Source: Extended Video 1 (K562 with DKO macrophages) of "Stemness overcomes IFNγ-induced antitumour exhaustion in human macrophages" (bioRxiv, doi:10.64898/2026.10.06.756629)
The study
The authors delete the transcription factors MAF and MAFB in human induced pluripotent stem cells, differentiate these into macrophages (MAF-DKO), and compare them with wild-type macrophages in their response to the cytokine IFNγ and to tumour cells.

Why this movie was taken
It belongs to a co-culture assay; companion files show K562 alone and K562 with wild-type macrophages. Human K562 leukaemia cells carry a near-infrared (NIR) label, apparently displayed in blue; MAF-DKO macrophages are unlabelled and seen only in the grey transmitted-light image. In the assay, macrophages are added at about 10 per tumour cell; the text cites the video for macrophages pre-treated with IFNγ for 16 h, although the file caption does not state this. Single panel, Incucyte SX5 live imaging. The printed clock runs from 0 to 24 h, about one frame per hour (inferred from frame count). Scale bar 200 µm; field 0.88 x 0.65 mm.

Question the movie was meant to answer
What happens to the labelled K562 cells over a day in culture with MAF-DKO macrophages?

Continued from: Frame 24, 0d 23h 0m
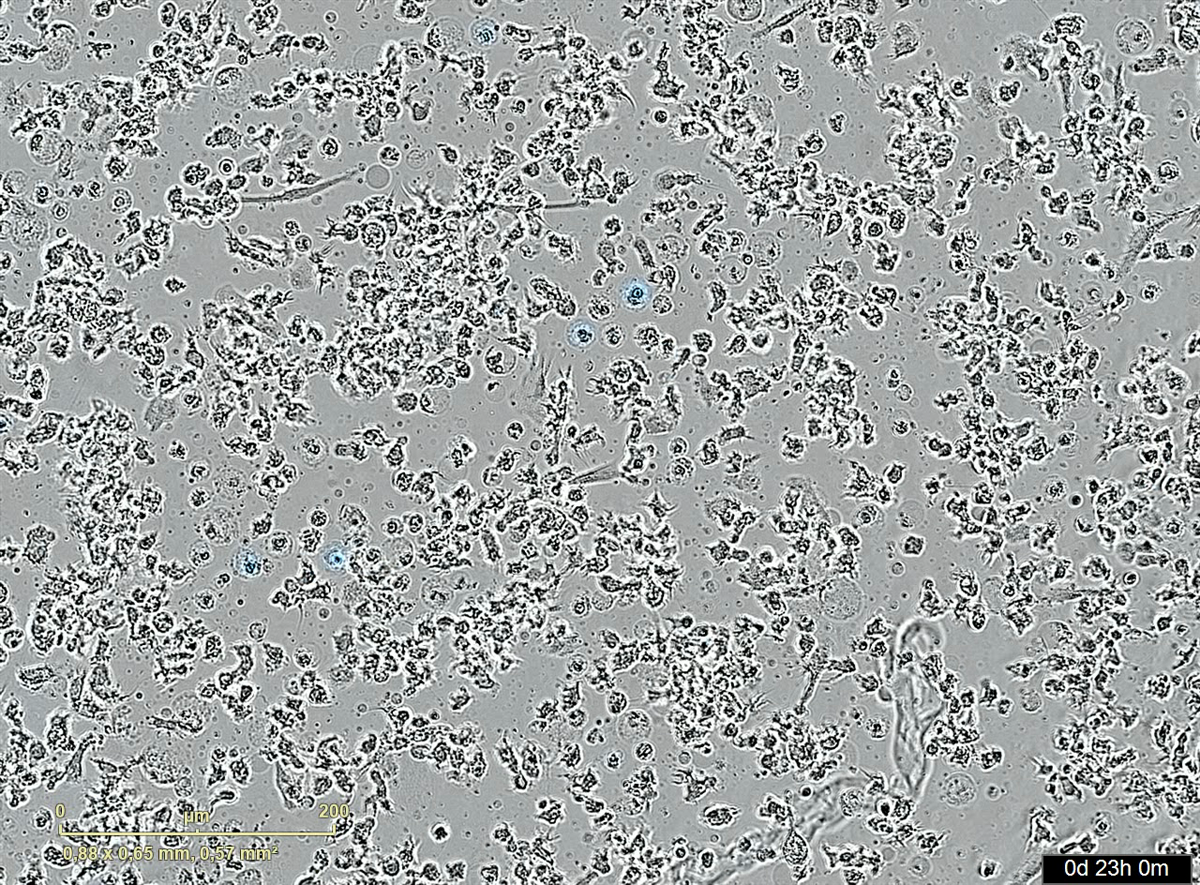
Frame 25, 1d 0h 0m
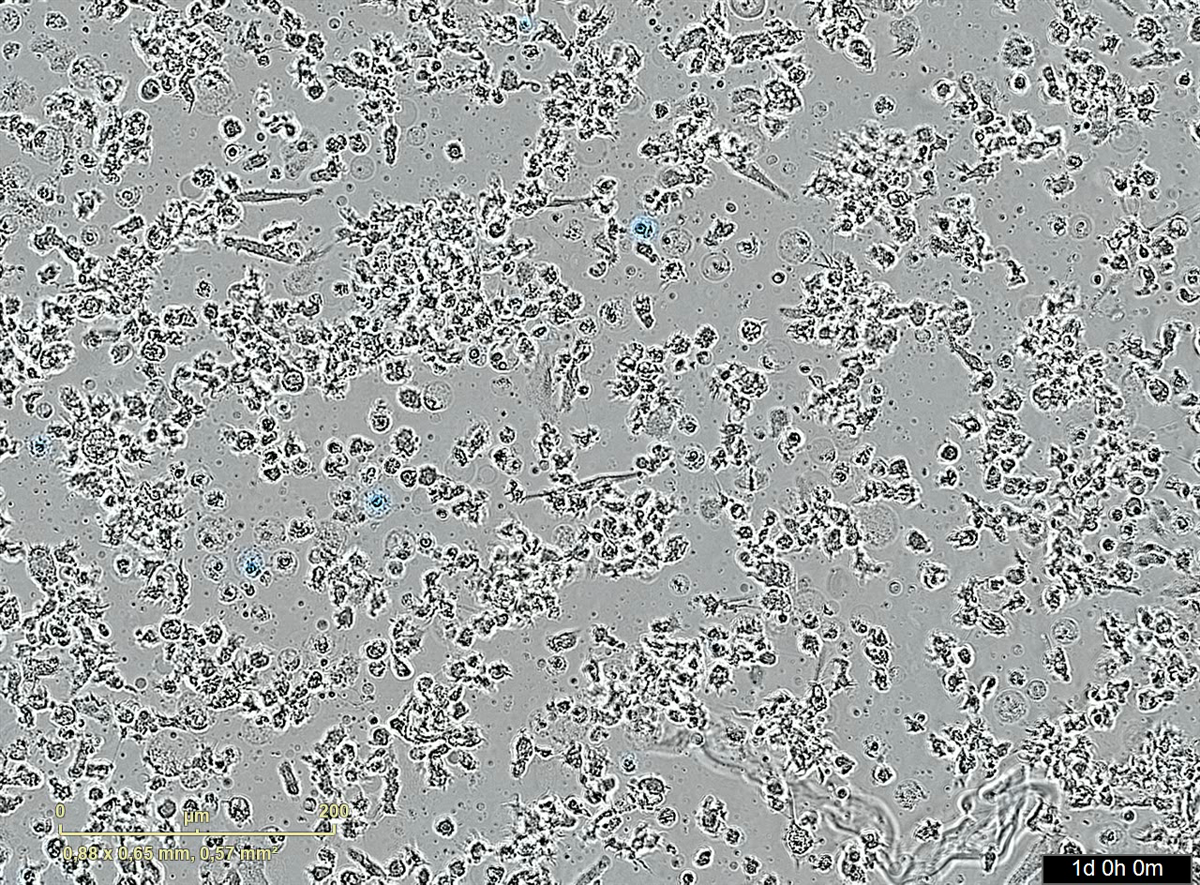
The K562 population ends the day almost without labelled cells, about 5–6 against roughly 70 at the start, and this last hour changes cell condition more than number. In the left gap, what is probably the same compact, bright K562 cell of 23 h appears as a larger, granular body with a distinct core and much the same total label. Such swollen granular cells already lay there at 21–22 h, so the compact look was probably overlap or focus, and this is slow persistence rather than new swelling. Its paler neighbour keeps its label among unlabelled granular balloons, so corpses still persist. Beside the central clump, one labelled cell remains but its paler partner is no longer evident; leakage or displacement could explain that. The cell barely in view at the left edge has now moved in, partly offsetting this loss.

Over the day, swelling from about 4–6 h preceded a steep loss of label between 9 and 15 h, then a slow tail. Delayed lysis explains this better than rapid engulfment. In the companion culture of K562 alone, labelled cells roughly double over the same day without fading, so the decline is neither spontaneous death nor bleaching, and the macrophages or what they release are the likely cause. The macrophages remain contracted and clumped, so their own health is uncertain.

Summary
Human K562 leukaemia cells share the dish with a large excess of adherent MAF/MAFB-lacking macrophages, reportedly primed with IFNγ. At 0 h, about 70 K562 cells carry NIR label and are mostly round and compact, and many touch macrophages. The macrophages spread during the first 2 h, contract mainly between 4 and 8 h into bristling clumps, and gather into denser clusters later. K562 numbers and total label hold until 9 h, but the cells swell: isolated labelled bodies widen from about 10 to 14 µm (at half-maximum) by 4 h and 16 µm by 8 h. Smooth lobes appear at 5–6 h, and by 8 h many cells are label-filled discs with a condensed, off-centre core. Total label then falls by about half by 12 h and 85% by 15 h; labelled cells drop from about 65 at 10 h to 40 at 12 h, 25 at 14 h and 15–17 at 15 h. A slow tail follows, with about 8 at 18 h and 5–6 at 24 h. Several cells fade in place while their bodies persist. This fits delayed lysis, in which membranes fail after swelling, better than rapid whole-cell engulfment.

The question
Over a day with MAF-DKO macrophages, the labelled K562 population does not expand; it falls by more than 90%. Compare 0 h (round, bright cells), 6 h (first lobed cells), 8 h (swollen but still labelled), 13 h (30–35 cells, many faint), 18 h (about 8) and 24 h (5–6). The companion files sharpen this. K562 alone rise from about 80 to 160 labelled cells with no fading or ballooning wave, so neither bleaching nor spontaneous death explains the loss. With wild-type macrophages, labelled K562 stay near 115–125 all day with little swelling: growth is checked, but the population survives, and those macrophages elongate rather than contract. The loss therefore needs macrophages and is far stronger with the DKO cells. Limits remain: one field per condition, more K562 cells in the wild-type field, IFNγ treatment of these files not stated, no death marker, drift at the field edge, and uptake that cannot be resolved. IFNγ's own role needs unprimed cells.

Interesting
1. K562 cells balloon hours before losing label. One cell kept an off-centre core and strong label from 10 to 16 h before fading, while another emptied within an hour. Swelling and rupture are separable steps in other cells: NINJ1-silenced human macrophages stay ballooned in pyroptosis (PMC9754625). I am confident of swelling before label loss, but not of the pathway: pyroptosis, necroptosis and late necrosis after apoptosis remain open. Test with a membrane-impermeant DNA dye, a caspase reporter, and caspase, RIPK1 or gasdermin inhibition.

2. Some K562 cells swell or fade in gaps with no macrophage touching them. Secreted TNF or other toxic factors could act, or death could follow an earlier contact. Human monocytes can either kill K562 cells or support their growth, depending on density (PMC1977957), so ratio matters too. Confidence is moderate, since hourly frames miss brief contacts. Test with transwells, conditioned medium, blocking antibodies, matched ratios and minute-scale imaging.

3. Unlabelled balloons appear by 4–7 h, before K562 label is lost, so not all are emptied tumour cells; some are probably dying macrophages. Others persist to 24 h uncleared. Mouse macrophages lacking MafB clear apoptotic cells poorly because they make less C1q (PMC5700178), which could contribute here. I am confident of the early balloons but unsure of their identity. Test with macrophage labelling, viability dyes, a pH-sensitive uptake probe, added C1q, and macrophages alone with or without IFNγ.

